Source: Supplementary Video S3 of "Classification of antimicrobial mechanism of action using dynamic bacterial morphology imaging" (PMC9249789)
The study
The authors film live, dye-stained Bacillus subtilis (strain 168) while antimicrobials from five target classes (cell membrane, cell wall, protein, DNA, RNA) are added, and ask whether changes in cell appearance over time can tell the classes apart.

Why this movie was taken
It is one of a set of six, a DMSO control and one drug per class. Here the drug is CCCP, the cell membrane class example, which disrupts membrane polarization, at 2.5 × MIC. It was added on top of the agarose pad after 6 min, so the earliest frames show untreated cells. Red is FM4-64 (cell membrane); green is SYTO-9 (nucleoid dye); overlap looks yellow or orange. Both dyes are also in the LB agarose pad the cells lie on. Single merged panel, spinning disk confocal, one frame every 3 min for 60 min; the clock at top left is hh:mm:ss. The scale bar is not stated for the movie (5 µm in the matching figure).

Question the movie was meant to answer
Do cell length, membrane staining and nucleoid staining change after CCCP is added, and if so how and when?

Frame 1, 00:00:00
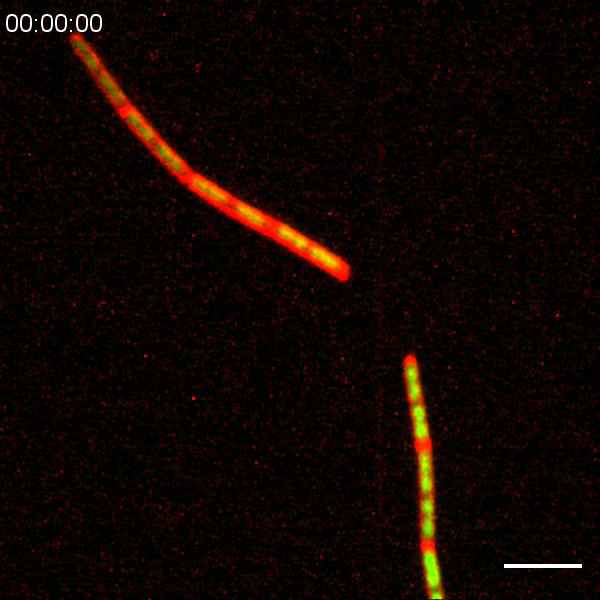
These are *Bacillus subtilis* cells growing as chains: each rod elongates, copies and segregates its chromosome, then builds a septum, but sisters stay joined until autolysins cut the shared wall. Respiration pumps protons outward, and the resulting proton motive force drives ATP synthesis and transport. In other work on this species, the membrane potential also helps hold division proteins such as MinD and FtsA at the membrane. CCCP will carry protons back across the membrane and collapse that force, so the movie asks whether growth, membrane organization and nucleoids change as energy is lost.

For now the drug is absent, and the cells look like intact, growing rods. FM4-64 outlines them continuously, with strong signal at the septa, where two membranes lie back to back. SYTO-9 marks separate nucleoid lobes spaced along each compartment, as expected when chromosomes are replicated and segregated. The longest segment, at the free end of the upper chain, holds about four lobes without a clear septum at its middle, so it is probably close to division.

The chains already differ: SYTO-9 dominates in the lower one and FM4-64 in the upper, probably through uneven dye uptake or focus. Each chain must therefore be its own baseline.

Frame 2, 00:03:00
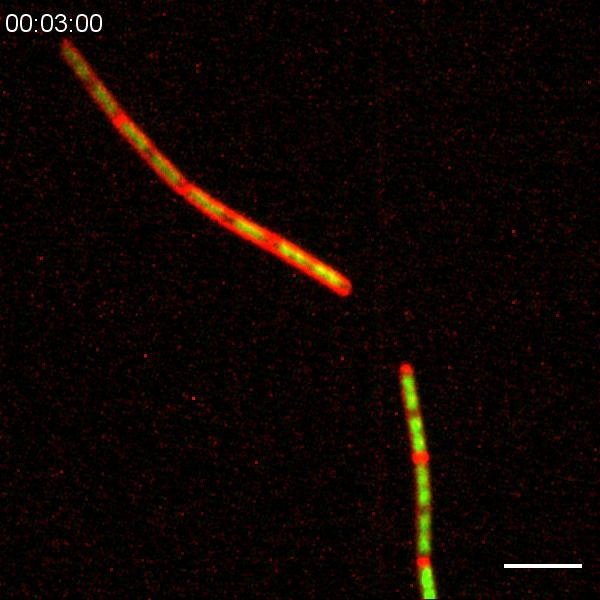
Still without CCCP, the cells keep growing, so the energy supply that the drug will attack is evidently working. Every complete compartment in both chains is slightly longer, and each chain has gained roughly 3 to 4% in 3 min. That is close to the limit of what can be measured in one interval, but the agreement between compartments favours real elongation over simple drift of the chains. Underneath, wall synthesis is probably inserting new peptidoglycan along the side walls, while turgor stretches the cell and the membrane expands to match.

FM4-64 remains continuous around the cells and strong at the septa, with no patches. SYTO-9 still fills discrete lobes, so the chromosomes remain compact and separated. In the longest segment of the upper chain, FM4-64 crosses the gap between the two middle lobes, probably a septum forming there. The lobes stand out more sharply against the membrane signal than before, but a small focus change or continued dye uptake could explain that.

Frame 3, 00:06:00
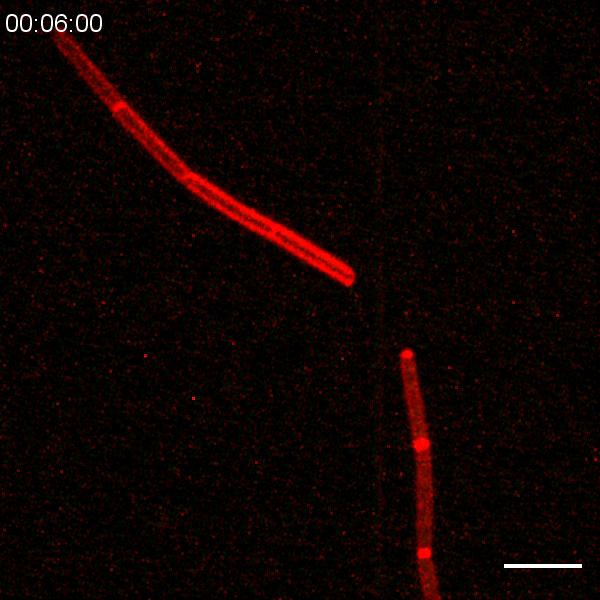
SYTO-9 has dropped from bright nucleoid lobes to about 4% of its signal in both chains within one interval. The trace that remains still follows the lobes seen at 3 min, so the chromosomes have probably not moved or dispersed; far less dye is being detected on them. CCCP was added around this time, so this frame may already be early treatment, and depolarization could reduce retention of the cationic dye. Cells given only DMSO keep bright lobes through the same step, so handling or bleaching alone is an unlikely cause. The remaining trace shows that the exposure was not simply missed, although weaker excitation or detection could still look like this. In related work, pore-forming antimicrobials also remove nucleoid stain early (PMC10860749), but CCCP is not known to make pores.

The membranes show no matching damage. FM4-64 stays continuous along the side walls and strong at septa, without patches, so the cells have not lysed. A crossing signal persists midway along the longest segment, supporting the suspected septum. Both chains lengthen by only about 2%, against 3–4% in the first interval. Compartments range from about 1 to 3%, so this may be the first slowing of growth, but one interval cannot establish it.

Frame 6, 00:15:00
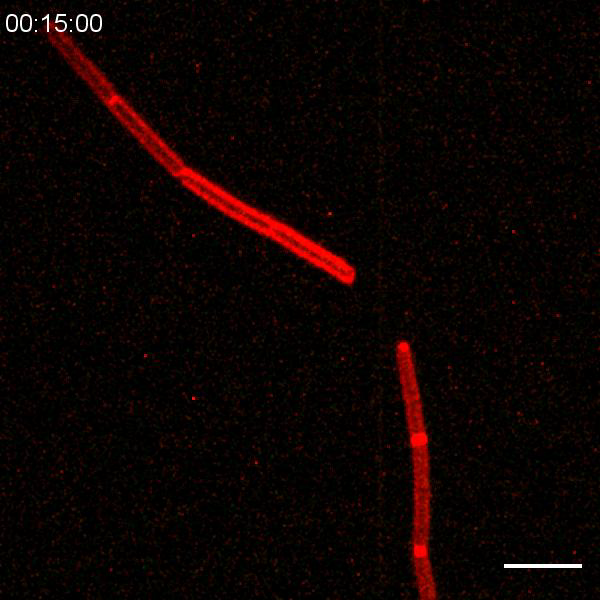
The cells are still elongating, but slowly, as expected if CCCP is draining the energy that supports growth. Complete compartments gain only about 2–4% over these 9 min, roughly what they gained in 3 min before treatment. The gain is gradual rather than a sudden swelling. Residual ATP from glycolysis could probably sustain some wall synthesis after the proton motive force falls, although these dyes measure neither ATP nor membrane potential directly.

SYTO-9 stays near background throughout. At 9 min the faint trace still follows the earlier lobes in both chains, so the nucleoids were still in place when last readable. By 12–15 min that pattern is lost in the lower chain and weaker in the upper one. This further fading suggests that dye is leaving or no longer being retained, beyond a fixed change in detection, although slow bleaching could contribute.

FM4-64 remains continuous, without patches or lysis. The faint crossing midway along the longest segment persists but does not mature into a strong septum. In a DMSO-treated chain of the same study, a similarly faint crossing became a bright septum within about 9 min. Division here has therefore probably stalled or slowed sharply. Loss of FtsA from the membrane could explain it, since its localization depends on the membrane potential (PMC11317493).

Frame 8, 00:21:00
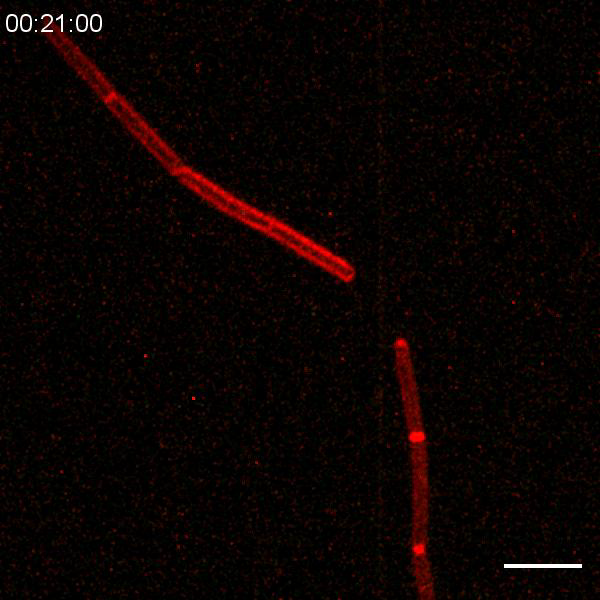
The cells have now almost stopped elongating, as expected once CCCP has drained the energy for wall synthesis. Over these 6 min the lower chain's two complete compartments and the upper chain's longest segment change by less than about 1%. The upper chain's next compartment gains at most 1–2%, within measurement error. The rods keep their width and shape, so the halt looks like stalled growth without lysis or obvious loss of turgor.

FM4-64 holds steady until 18 min, then dims along the side walls of both chains by 21 min, while septa stay relatively strong. Dye could be leaving the membrane, but a small focus shift or fluctuation in excitation could also dim both chains together, and steady bleaching alone fits the abrupt drop poorly. The membranes remain continuous without patches.

The crossing midway along the longest segment is clearer against the dimmer walls but no stronger, which supports a stalled septum. SYTO-9 has not returned.

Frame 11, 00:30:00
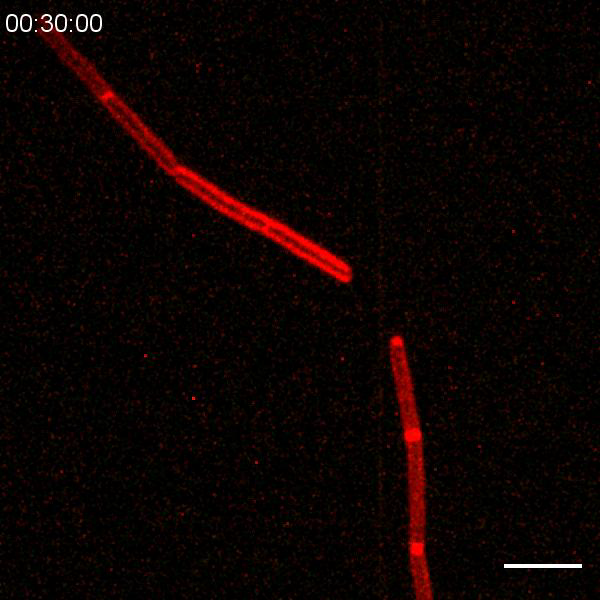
The cells remain in near-complete growth arrest, as expected if CCCP keeps short-circuiting the proton gradient and leaves too little energy for wall synthesis. Over 9 min each complete compartment changes by only about 1%, within measurement error, whereas untreated cells gained 3 to 4% in a single 3 min interval. The rods keep their width and smooth outline, so the envelope is still holding, with no visible lysis.

FM4-64 stays dim until 27 min, then brightens in both chains together by 30 min. This reversal weakens my earlier suggestion that dye was leaving the membrane. Shifting focus or excitation is likelier, although renewed uptake from the pad is possible. The membrane stain stays continuous, without distinct patches.

The crossing midway along the longest segment still spans the cell as a thin line, and it has not become as strong as the lower chain's septa, so division there probably remains stalled. SYTO-9 has not recovered, leaving the nucleoids unreadable.

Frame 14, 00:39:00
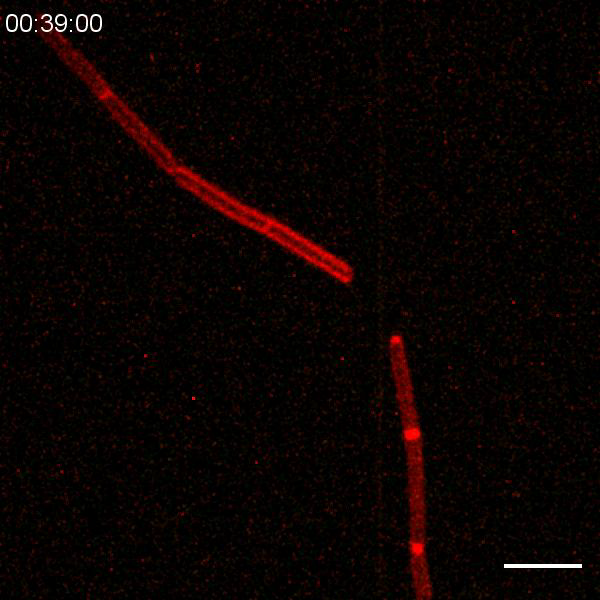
The cells stay arrested, about 33 min after CCCP addition. Every complete compartment in both chains keeps its length to within about 1% over 9 min, with unchanged width, so there is neither measurable recovery nor shrinkage. Any ATP still made by glycolysis is probably too little to restart wall growth.

The envelope also holds. In other work on *B. subtilis*, collapsing the proton motive force can activate autolysins and cause lysis, or make fluid lipids cluster with detached MreB. Here no cell lyses, sisters remain joined at their septa, and FM4-64 stays continuous without distinct patches, although this resolution could miss small domains.

FM4-64 falls, recovers and falls again in both chains together, which further favours focus or excitation changes over real dye exchange. The midcell crossing in the longest segment remains a thin line, with no clear constriction, consistent with stalled division. SYTO-9 is still absent, so the nucleoids remain unreadable.

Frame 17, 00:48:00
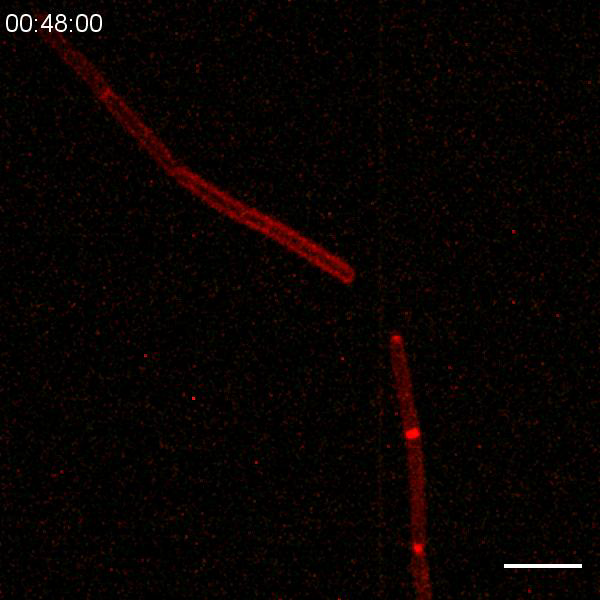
The cells remain nearly arrested about 42 min after CCCP addition: compartments bounded by two septa change by well under 1% over these 9 min, with unchanged width and no swelling, shrinkage or lysis. Both chains are nevertheless about 2% longer than at 21 min, which suggests a very slow residual elongation. Wall synthesis shows no sign of recovering, probably because the proton gradient stays collapsed, although these frames cannot tell lasting inhibition from cell death.

FM4-64 is similar at 42 min, then declines in both chains through 45 and 48 min. Having reversed before, this fall could again be focus or excitation, but bleaching or dye loss could add to it. Membrane stain swings by similar amounts in DMSO-treated cells, so the swings need not be a drug effect. The lower chain's septa still stand out, as doubled membranes should, and the outlines remain continuous, so the envelope has not broken down.

The midcell crossing in the longest segment is fainter in the dimmer stain but still spans the cell at the same place, without becoming stronger relative to the walls. It has neither regressed nor matured, which keeps stalled division the likelier reading. SYTO-9 remains near background.

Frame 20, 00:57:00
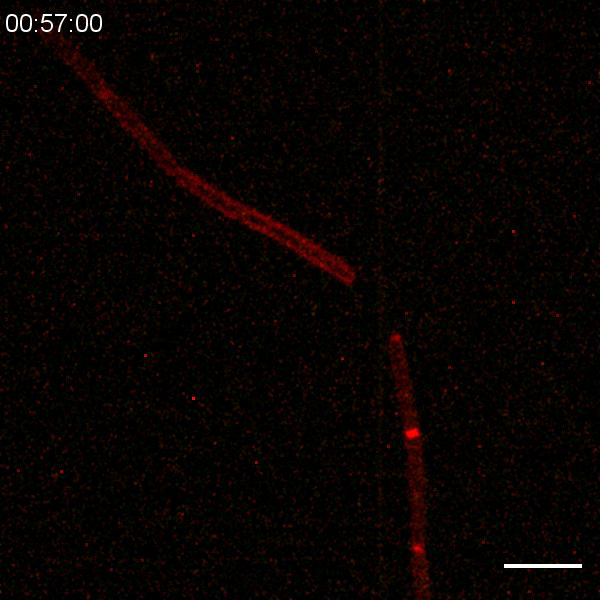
The cells remain nearly arrested about 51 min after CCCP addition. All complete compartments keep their length within about 1% over these 9 min and their width is unchanged. Added up since 21 min, both chains have crept up by nearly 3%, about one-twentieth of the untreated rate, so wall growth has not recovered but may not have stopped entirely. The protonophore probably still dissipates the proton gradient, although dormant and dead cells could look similar here. With no lysis, shrinkage or separation of sisters, the wall evidently still supports the rods.

FM4-64 recovers in both chains at 51 min, then fades through 54 min to its weakest level at 57 min. That rebound makes lasting dye loss a poor explanation for the 48 min dip; focus or excitation probably drives the swings, with bleaching perhaps lowering the overall level. The dim membranes look grainy, but this is near the noise and is not evidence of lipid domains.

The midcell crossing in the longest segment is still there at 51 and 54 min, no stronger than before, and cannot be separated from noise at 57 min. The septum probably remains stalled. SYTO-9 remains near background.

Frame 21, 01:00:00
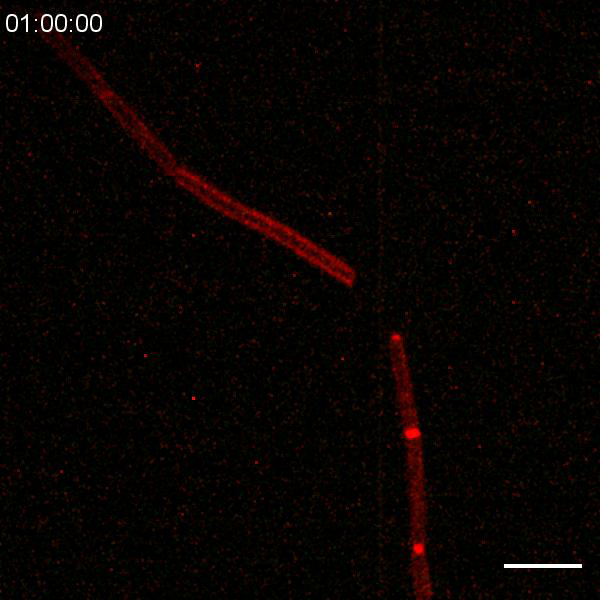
The cells end the hour still nearly arrested, about 54 min after CCCP addition. Every complete compartment keeps the length and width it had at 57 min, and sisters remain joined without lysis. FM4-64 brightens again along the walls, septa and exposed pole of both chains, so the weak stain at 57 min was not lasting dye loss. Its graininess also lessens, which fits noise better than lipid domains. No strong septum has matured midway along the longest segment, so division there has not visibly completed.

Across the movie, elongation slowed after CCCP and nearly stopped by about 21 min, then crept on by only about 3%, probably because the lost proton gradient left too little energy for wall synthesis. DMSO-treated cells kept growing and dividing over the same hour. FM4-64 fluctuated without a clear lasting reorganization, and it fluctuated in DMSO too. SYTO-9 fell abruptly around drug addition and never recovered, whereas DMSO-treated cells kept bright nucleoids. A CCCP-linked loss of dye is therefore likely, although a detection change in this one recording is not fully excluded. The lobes kept their places in the first minutes, but later nucleoid shape and cell death cannot be judged.

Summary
*Bacillus subtilis* grows as chains of rods. The cells insert new wall, segregate chromosomes and build septa, and respiration supplies much of the energy by pumping protons outward. CCCP carries protons back across the membrane and so should collapse that gradient, although neither dye measures it directly.

At 0–3 min the untreated rods lengthened by about 3–4%, with discrete nucleoid lobes and continuous membranes. At 6 min, around drug addition, SYTO-9 fell to about 4% of its signal in both chains and never returned; the trace left at 6–9 min still followed the earlier lobes, then faded. Elongation was about 2% from 3 to 6 min and 2–4% over the next 9 min, and it nearly stopped by 21 min. Some ATP from glycolysis probably carried growth through this period. From 21 to 60 min the rods kept their width, stayed joined and did not lyse, while both chains crept up by just under 3%, about one-twentieth of the untreated rate. FM4-64 rose and fell in both chains together and ended dimmer than at 6 min, without distinct patches.

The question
The movie, read beside its DMSO control, answers this partly. Length: growth slows around drug addition and is nearly arrested by about 21 min, whereas DMSO-treated cells lengthen by about 70% by 48 min. Membrane: FM4-64 stays continuous and septa persist, but the side walls end dimmer (6 against 60 min). Reversals at 30, 51 and 60 min, and similar swings with DMSO, point to focus or excitation changes with some bleaching, so a drug effect is not established. Nucleoid: SYTO-9 is lost abruptly between 3 and 6 min, while DMSO-treated cells keep bright lobes for the hour. A CCCP effect on dye retention is therefore likely, and early loss of nucleoid stain is also reported for other membrane-active drugs (PMC10860749). A detection change in this recording is not fully excluded, and the addition time is known only to about one frame. Lobe positions were unchanged at first; later nucleoid shape is unreadable. Only two chains are visible.

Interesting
First, the longest segment carries a faint midcell FM4-64 crossing from 3 min that stays in place, is still detectable at 54 min, and never becomes a strong septum. In DMSO a similarly faint crossing became a bright septum within about 9 min. Depolarization may have stalled division by releasing FtsA, which needs the membrane potential for its localization (PMC11317493), or by cutting energy for septal wall synthesis. Confidence in the stall is moderate, from one septum; confidence in the cause is low. Imaging FtsZ and FtsA fusions with a fluorescent D-amino acid would test it.

Second, FM4-64 stays strong at the lower chain's septa while the side walls dim (48 and 60 min). Those septa are at the display maximum throughout, so they could dim without showing it, and doubled membranes add to their brightness. Slower dye loss from septa is possible, but confidence in a biological cause is low. Unsaturated z-stacks with a second membrane dye, plus a bleaching control, would separate these.

Third, the nearly arrested rods neither lyse nor shrink for nearly an hour, although depolarization can release autolysin activity and lysis in this species (PMC11317493). The same staining does reveal lysis in the ampicillin movie. Autolysis may be slow here, or the cells may be dormant. The intact outlines are clear, but their cause is uncertain. CCCP washout with regrowth, a viability count and an autolysin mutant would test it.

